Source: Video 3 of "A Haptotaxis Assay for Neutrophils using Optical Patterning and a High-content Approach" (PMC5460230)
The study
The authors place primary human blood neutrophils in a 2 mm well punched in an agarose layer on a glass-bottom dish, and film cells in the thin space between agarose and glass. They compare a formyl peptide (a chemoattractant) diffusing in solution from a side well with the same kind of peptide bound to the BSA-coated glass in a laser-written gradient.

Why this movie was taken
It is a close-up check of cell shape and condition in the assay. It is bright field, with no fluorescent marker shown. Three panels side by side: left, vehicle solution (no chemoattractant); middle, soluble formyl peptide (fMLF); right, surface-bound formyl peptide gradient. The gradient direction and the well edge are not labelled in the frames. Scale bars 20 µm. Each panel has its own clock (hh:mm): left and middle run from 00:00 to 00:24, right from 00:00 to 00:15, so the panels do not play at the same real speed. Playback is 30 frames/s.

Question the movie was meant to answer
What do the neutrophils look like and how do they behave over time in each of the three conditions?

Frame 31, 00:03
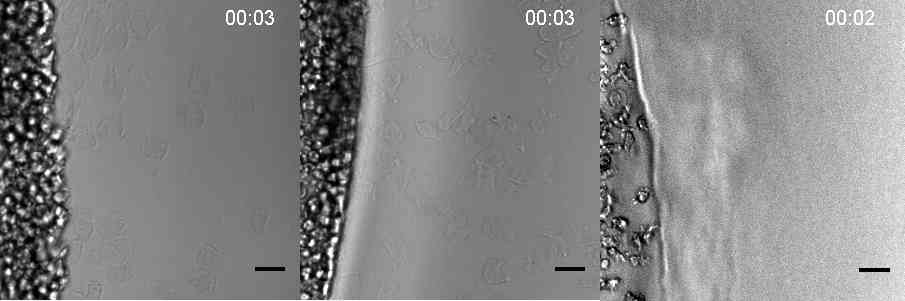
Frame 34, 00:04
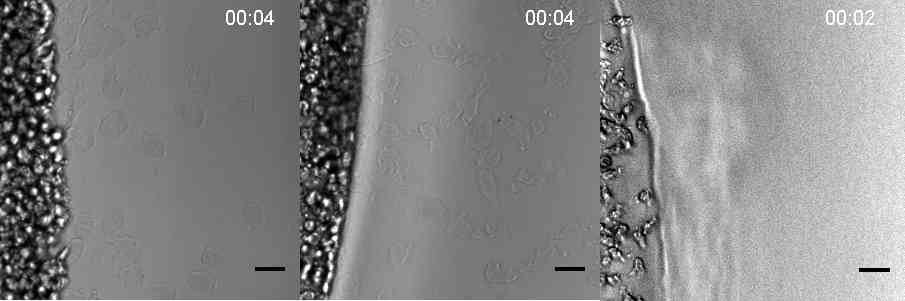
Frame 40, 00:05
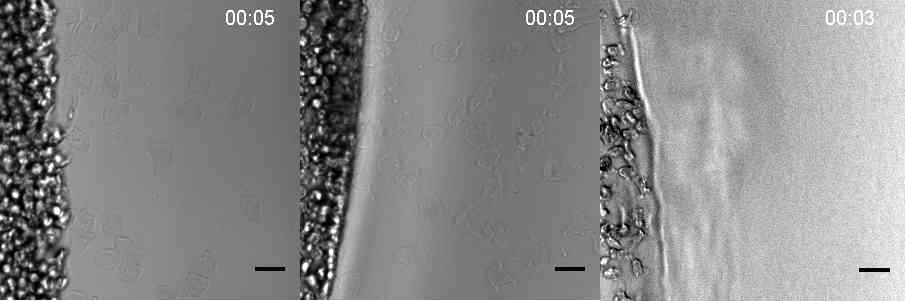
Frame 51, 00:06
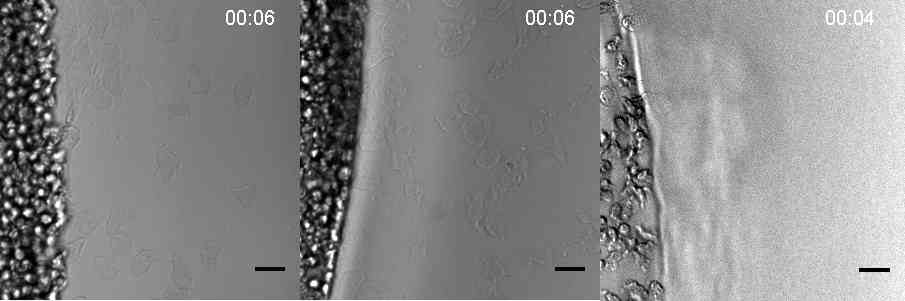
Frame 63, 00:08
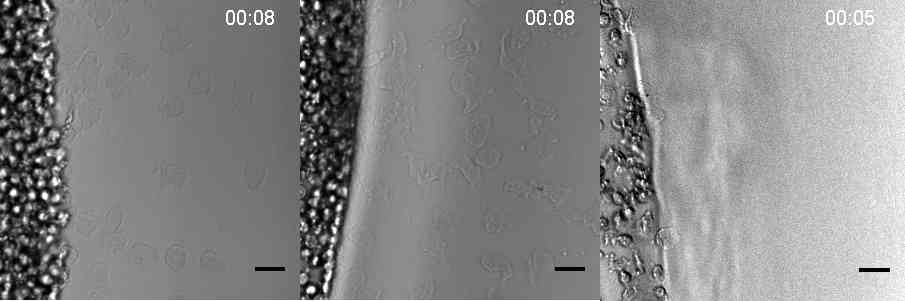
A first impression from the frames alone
Entry under the agarose seems to sweep along the well edge instead of starting at random places. Seen: a cell first lies astride the edge at its upper end (about frame 31). The first lasting invader crosses lower down (about frames 58-74). Further flattened cells cross below it (about frames 95-121), and pale outlines later appear further down still (about frames 148-169). The successful sites are roughly ordered over about 150 µm of edge. A probe low on the edge (frames 58-64) fails while cells higher up succeed. Inference: a relay between neighbours, a travelling crowd, progressive lifting of the gel, or a graded bound signal along the edge could each give this order. The gradient runs along the well edge in the companion haptotaxis movie. If it does here too, the order of entry might report gradient position even when the direction of crawling does not. With about four sites, chance ordering is possible.

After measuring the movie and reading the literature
Neutrophil entry under gel: no clear sweep
In this one clip, white blood cells broke in under the gel at seven scattered places that do not form a top-to-bottom wave when all are judged by the same rule; in a companion movie places with more surface-bound attractant tended to be entered sooner, close to what the authors already report.

The first reader saw neutrophils enter beneath agarose in order from the upper to the lower end of a well edge, and asked whether a relay, a crowd, gel lifting or the bound gradient could cause it. No replicate, pattern image, gel height or receptor block exists for this panel, so cause cannot be tested here. 

The single events are real. A cell straddles the edge at the top from about frame 31, the first lodged invader crosses at y about 97 near frame 68, and a low probe fails at frames 60-64. Invaded cells are almost invisible, so I removed the static background. Lasting outlines then appear at y 97 (frame 68), y 12, 145 and 180 (76-80), y 282 (92-96), y 75 (about 106) and y 50 (about 116); y 200-240 fills last. All seven sites under one rule show no order (rho -0.34, p 0.46), and scoring errors of 12 frames do not change that. 

Evidence against me: count the straddling cell as the top entry and keep five foci, and the order is strong (rho 0.97, p 0.033); with all seven sites it vanishes (0.09). Seven sites would catch a tidy sweep (over 99%) but a very scattered one only half the time. A noisy sweep stays possible, about 10%. 

Longer edges in Videos 2 and 5 show no end-to-end trend. Neighbouring stretches do enter at similar times, so short runs of order are expected in a 200 µm view. 

For the gradient remark, evidence is split. In Video 2, stretches with more bound peptide are entered sooner in four of four settings (rho -0.37 to -0.61), borderline against shifted patterns (p 0.03-0.05). In Video 5, first entry does not differ significantly between saturated and 20% peptide (p 0.17-0.64), though that movie starts with invaders. The authors report higher exit rate at high peptide over two hours. Their patterns alternate every 100 or 200 µm, so a one-way order over this view would need a particular phase of the gentle pattern. 

I read the panel as scattered breaches, about 75%. Peptide level, gel seal and chance may each contribute; that is inference. Relay is disfavoured because a gap between open sites stayed shut while a distant site opened. Pioneer cells opening a soft barrier are already described (PMC12140350). What remains is one movie's small extension of a published dose effect.

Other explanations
Contributors 1-3 can act together. 
1. Bound peptide level sets where entry is early. For: Video 2, 30 bins, rho -0.37 to -0.61 in 4 of 4 settings; in the three taken further, shift-test p 0.03-0.05, partial rho on crowd brightness -0.45 to -0.56. Against: only 1 movie; the weakest setting was not taken further; Video 5, saturated versus 20% halves, shows no significant difference in first entry (median frame 37 vs 20, wrong way, p 0.46; or 51.5 vs 81, p 0.64; bins empty at start 40.5 vs 74, p 0.27 and 51.5 vs 99, p 0.17), though that movie starts with invaders. Published patterns rise and fall every 100 or 200 µm, so only the gentle one, in one phase, could give a one-way order over this 200 µm view. About 35% here. 
2. Uneven gel seal or lifting. For: step in the edge where the astride cell lodges; neighbour similarity on uniform peptide. Against: no height data. About 30%. 
3. Crowd arrival or chance. For: crowd dense at y 90-200, frames 40-80. Against: crowd texture does not predict onset, rho -0.27 to 0.20; in Video 2 crowd rho -0.19 to -0.43. About 30%. 
4. Relay or follower effect. For: neighbour similarity. Against: y 50-75, between open sites, stays shut until 104-116. About 10%. 
5. True noisy one-way sweep. For: the selected-site p 0.033. Against: 7-site order. About 10%. 
6. Drift or splicing: no repeated frames, small shift. Under 5%.

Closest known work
Nearest, PMC5460230 (opened): same assay; penetration rate depends on bound-peptide dose. Left as new: only first-entry time against gradient position in Video 2, one movie, a small extension. 
PMC12140350 (opened, passages): slow neutrophil pioneers open a deformable interface, trailing cells go faster; not along an edge. 
PMC10407253 (opened, passages): first adhered neutrophils promote later ones at endothelial hotspots; needs endothelium. 
PMC12247838/PMC12264731 (search opening only): macrophages entering confinement move directionally. 
PMC7781602 (search opening only): theory of diffusive relays.

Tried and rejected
Frame repeats and drift. Row-normalised kymographs biased by early texture. Crowd texture as predictor in Video 3, no relation. Video 2 analyses with a wrong edge discarded; a check has an edge fit with 2.5 px residual on the 60% of rows kept as inliers. Peptide dose as cause of first entry in Video 5: not significant. Relay by LTB4 not testable from these movies.

